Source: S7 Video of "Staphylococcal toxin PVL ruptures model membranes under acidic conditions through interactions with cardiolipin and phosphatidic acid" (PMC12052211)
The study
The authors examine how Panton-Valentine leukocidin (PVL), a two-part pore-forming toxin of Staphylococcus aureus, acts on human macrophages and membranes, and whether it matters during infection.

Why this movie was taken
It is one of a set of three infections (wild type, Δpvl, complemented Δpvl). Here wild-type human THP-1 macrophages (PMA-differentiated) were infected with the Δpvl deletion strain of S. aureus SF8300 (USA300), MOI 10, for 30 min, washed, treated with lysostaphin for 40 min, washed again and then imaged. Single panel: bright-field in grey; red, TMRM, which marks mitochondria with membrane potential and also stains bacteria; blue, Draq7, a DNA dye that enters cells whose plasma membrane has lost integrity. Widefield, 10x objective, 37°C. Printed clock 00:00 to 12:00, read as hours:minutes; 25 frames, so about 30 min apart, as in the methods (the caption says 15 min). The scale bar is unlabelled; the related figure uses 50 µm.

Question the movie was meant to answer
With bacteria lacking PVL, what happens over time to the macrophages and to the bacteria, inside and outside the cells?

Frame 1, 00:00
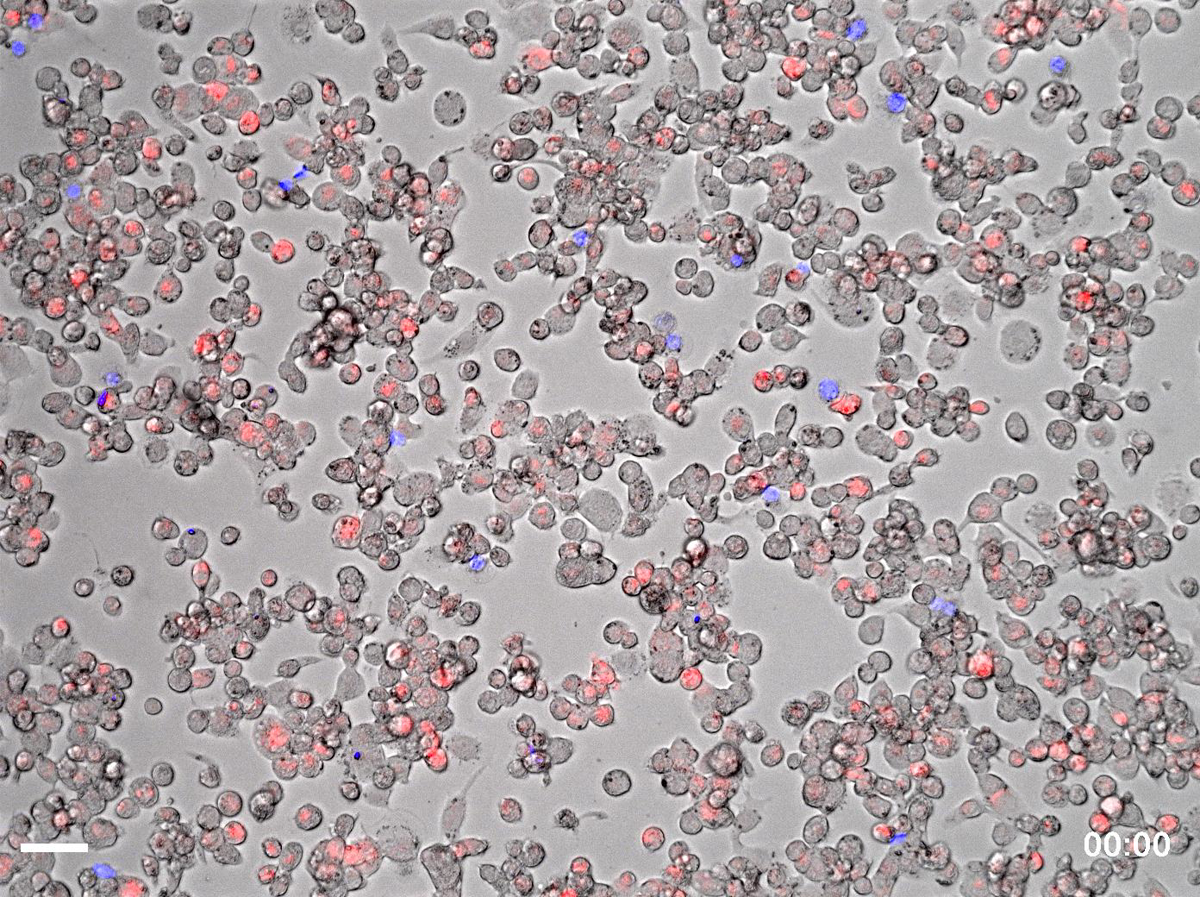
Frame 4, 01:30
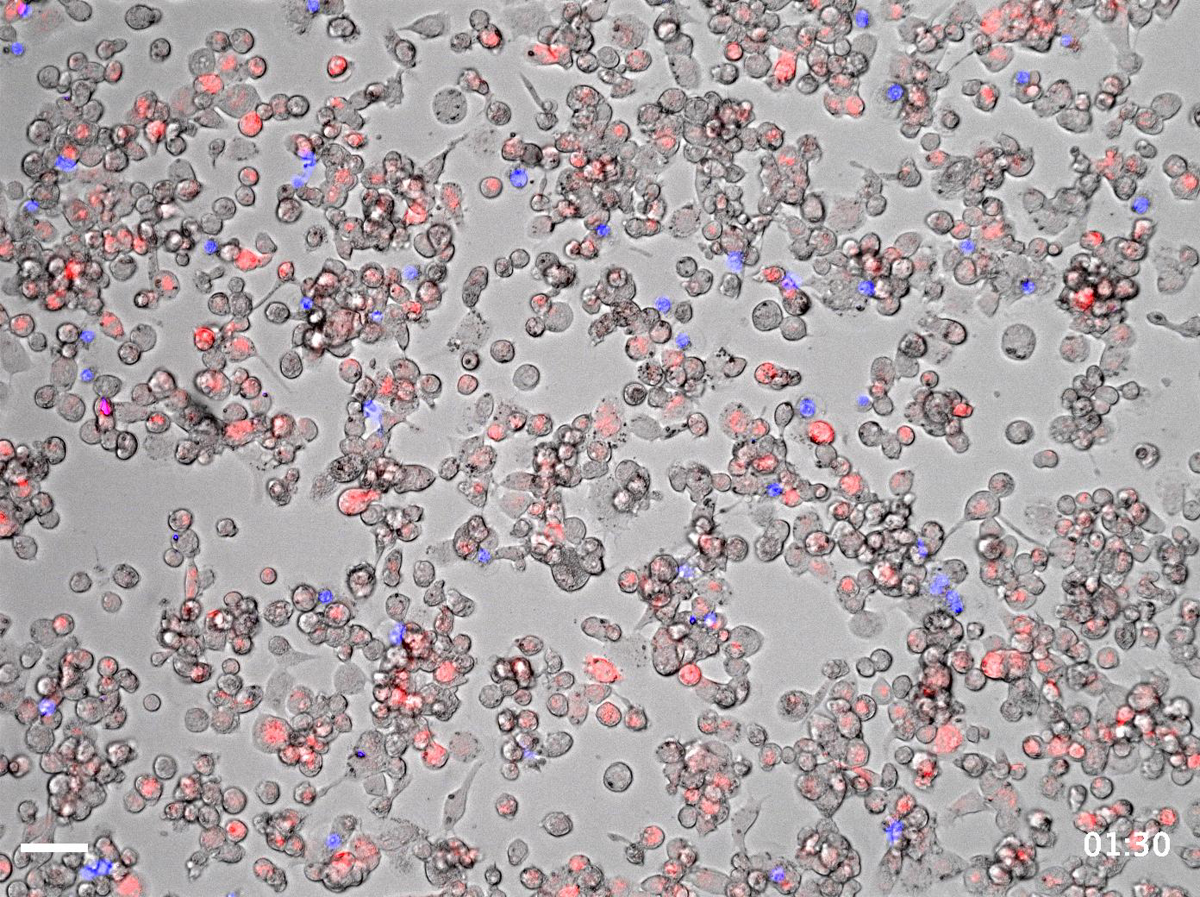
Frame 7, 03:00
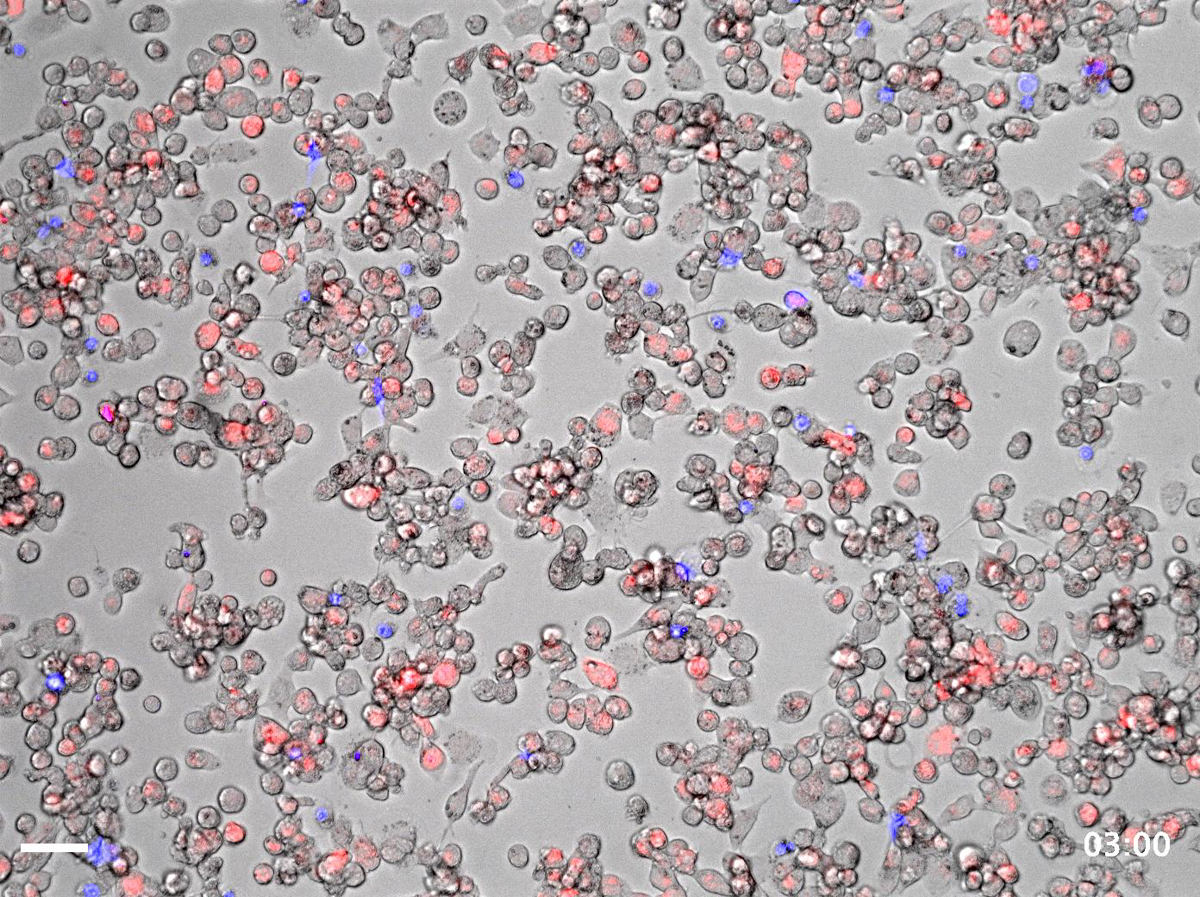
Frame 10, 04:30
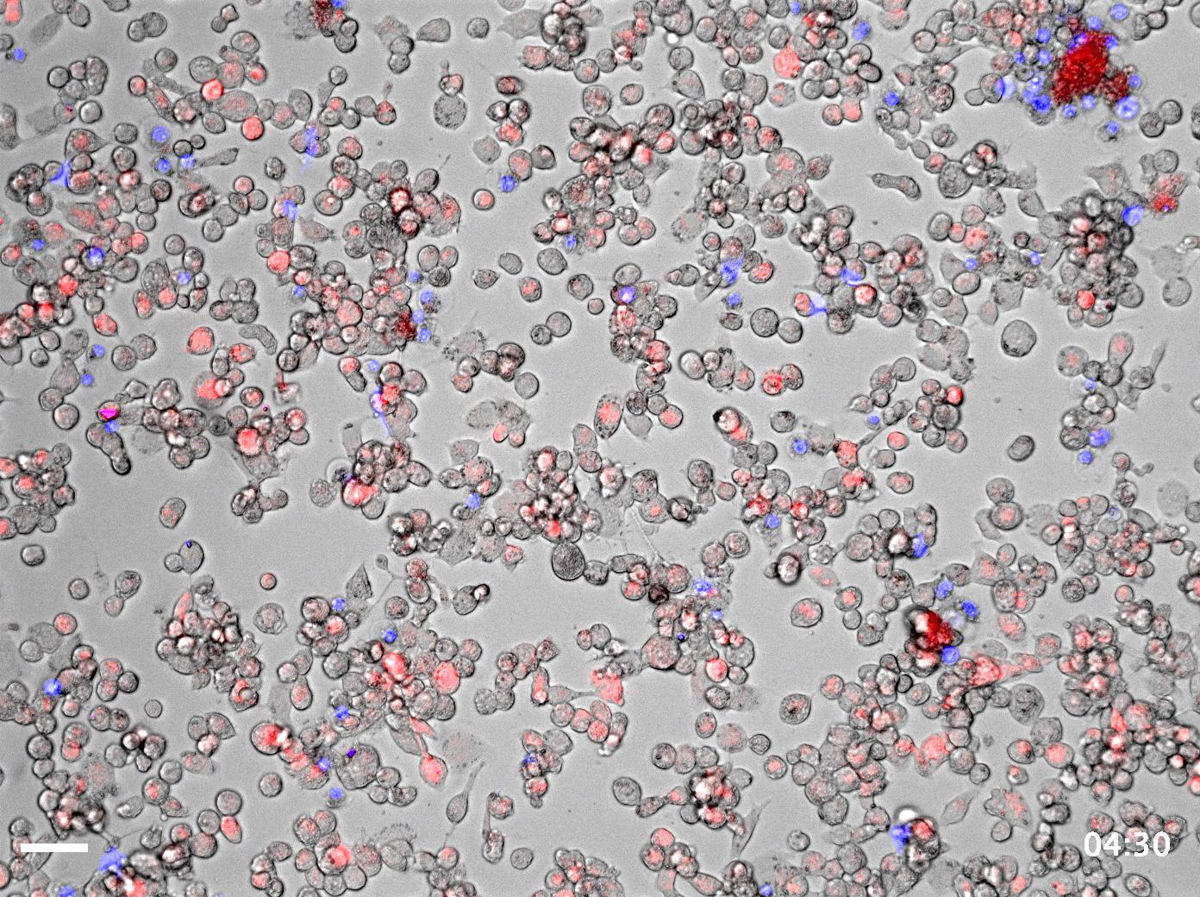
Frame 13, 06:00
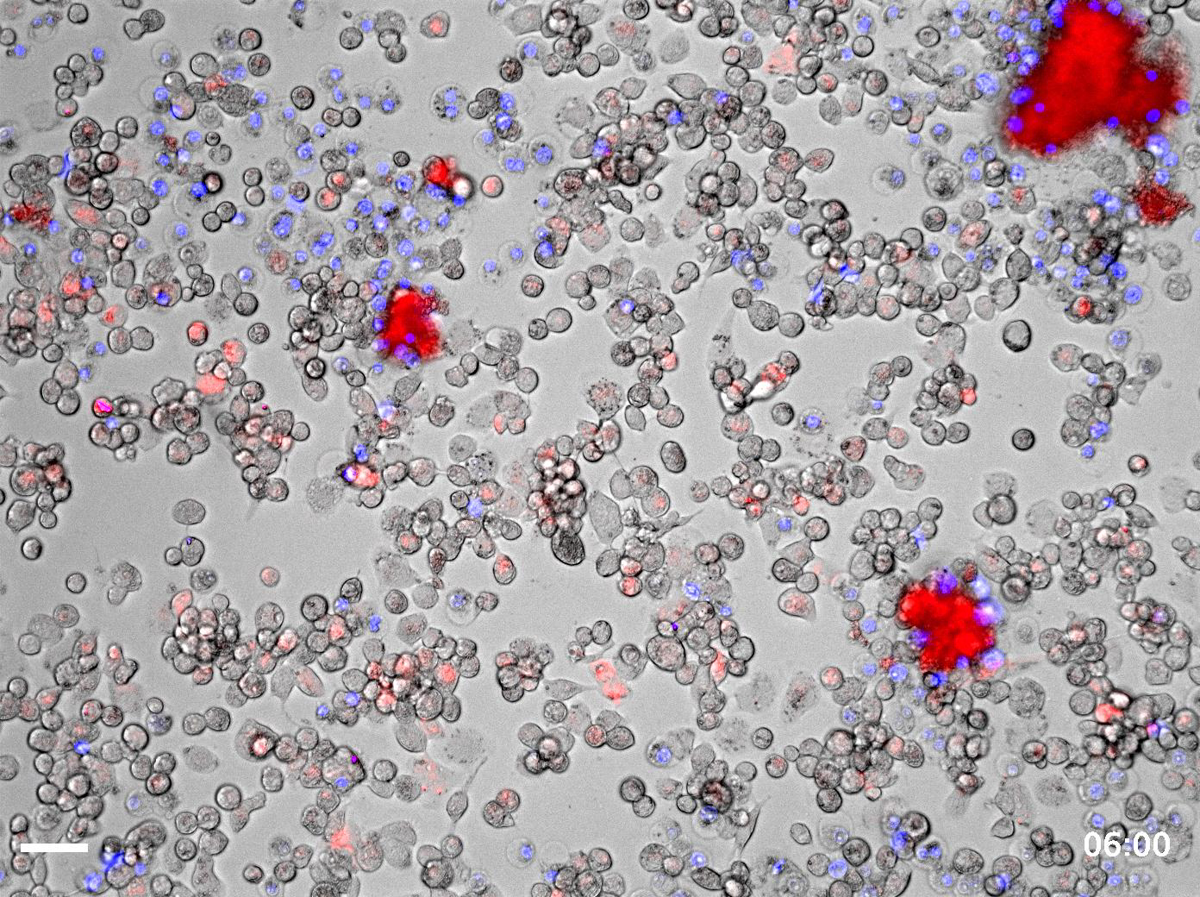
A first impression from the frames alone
An isolated macrophage condenses for hours and its dark granules gather before it ruptures. Seen: at 00:00 the cell is broad, with several dark granules near its edge. By 01:30 to 04:00 it is narrower and one dark spot stands out at its margin. At 06:00 to 06:30 it is a small, dark-rimmed sphere, and at 07:00 it is swollen, pale and Draq7-positive. Inference: the slow contraction could be loss of adhesion, volume loss through ion efflux, or a response to bacteria or vacuoles merging into one compartment. It means the lytic swelling has a long visible prelude, which a sudden pore attack alone would not predict. The notes describe only the rupture.

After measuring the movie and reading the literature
One macrophage rounds up before bursting
One isolated macrophage in an infected culture shrank early, held steady for about three hours, then tightened into a dark ball for about an hour and a half before it leaked, but of four large flat cells followed in this movie only this one did so, so it is not a required prelude to death.

Two tests that this claim needs could not be run: uninfected cells followed for 7 h, and z-stacks or a volume readout. A third, whether the dark-ball stage predicts membrane leakage, came out against it: 11 of 35 dark tracks took up Draq7 within 1 h, against 60 of 269 others (p=0.29).

The cell itself is real. Its area falls from 1344 to 1023 px in 2 h, stays at 1023-1097 px until 5 h, then falls to 841 px at 6.5 h as it becomes a dark ball; at 7 h it is swollen, pale and Draq7-positive. So it does not condense continuously. Its dark granules gather loosely in the first 3 h (dispersion 0.61 to 0.38, then back to 0.41-0.52); fusion is not shown.

It is 1 of 4 large flat cells followed in this movie. The best comparison, with the same granules, keeps 924-1016 px for 4 h and goes Draq7-positive at 5.5 h unshrunk, with granules still scattered. Another stays flat until about 6.5 h. A third rounds into a pale, not dark, circle about an hour before Draq7. A long contraction is thus not required for death. Seven smaller tracked cells did not shrink in the first 2 h (0.96-1.15).

The late rounding alone is seen elsewhere. The cell just below darkens at 5-6 h, then swells and pales, with no Draq7 by 8.5 h. One cell in the wild-type infection narrows, darkens and pales, so the stage is not special to bacteria lacking PVL. Darkness did not separate dying from surviving cells in any of three movies; recent area loss did so in S7 (12 deaths) but not in S6 or S8.

Cause is untested. Loss of adhesion gives a smaller, darker outline at constant volume, so ion efflux is not needed. No bacteria are resolved in the cell, and its red signal does not rise. A debris speck loses contrast early and again at 5.5 h, so focus may add to the appearance. Nor does a prelude argue against sudden pore attack: the lethal hit could come separately, and most of the field dies within the same hours.

The passages and figures read report escape and death rates, not this shape change; S11, S12 and S14 were not opened. The nearest paper opened shows contraction of S. aureus-infected HeLa cells before death. What remains new is one two-step example in one THP-1 cell, of low interest.

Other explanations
1) One continuous death programme from 0 h (about 10%). For: net shrinkage and early gathering. Against: 3 h plateau; twin dies without it. 2) True volume loss, e.g. ion efflux through pores, in the late step (about 10%). For: smaller and darker before swelling. Against: rounding alone predicts the same; height and ions not measured. 3) Bacteria-containing vacuoles merging (about 5%). For: spots draw together. Against: separate spots again at 4.5 h; cell red signal R-G only 0-4.2, no red growth. Granule identity untested. 4) De-spreading unrelated to infection, e.g. after washing, for the early step: not excluded, may be part of the best reading; needs a long uninfected movie. 5) Focus or display change producing most of the appearance (about 10%). For: debris contrast falls early and at 5.5 h. Against: twin's area and darkness hold over the same frames. Remaining 10%: other.

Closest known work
Nearest, opened by passages: PMC8443034. Live imaging of S. aureus JE2 in HeLa shows host-cell contraction and rounding with replication before death, dependent on staphopain A. Same: contraction before membrane failure in infected cells. Differs: epithelial, bacteria seen; in human macrophages staphopain A made no difference to the caspase signal. Left as new: only that one THP-1 cell under delta-pvl infection shows a two-step version, n=1. PMC5682879 (opened by passages): mouse macrophages swell as dye enters in pyroptosis; GSDMD-deficient ones round, shrink and transiently gain TMRM, as the cell below the target did (R-G 15.5, 23.4 at 6.5-7 h). PMC9867732 (opened by passages): S. aureus masses then lysis of human macrophages; no contraction in passages read. PMC2169301 (opened by passages): no sign of necrosis until sudden lysis. PMC4466499: abstract opening only, LukAB kills human monocytes via NLRP3/ASC when extracellular.

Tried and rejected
Dark ball as predictor of lysis. Loose count, repeated records, lysis = Draq7 or paling within 1 h: S7 6/11 dark vs 13/166 (p=0.0002), S6 5/9 vs 14/110 (p=0.005), S8 1/1 vs 5/55 (p=0.11). Rejected: repeated cells, and the paling rule favours dark cells. Even so most lyses counted (32 of 44) came from not-dark records. Strict count, one record per track, Draq7 only: S7 6/13 vs 22/110, S6 5/18 vs 23/101, S8 0/4 vs 15/58, pooled 11/35 vs 60/269, p=0.29. Limits: dark tracks are timed from their darkest frame and others from their last live frame; pale-swollen cells without Draq7 are missed; 30 min sampling can miss a short stage. Dying-vs-surviving features other than 4-frame area were not significant in S7 (dA p=0.055; area p=0.07), and none in S6 or S8. Early shrinkage in S8: n=0 tracks. An S6 flat granular cell at (403,805) seems by eye to narrow over 0-2 h, forms no dark ball and dies near 6 h, unmeasured. Segmentation merged the twin with neighbours from frame 4, replaced by watershed; S6 cell invalid at frames 4 and 14. Trackers keep only isolated convex cells.

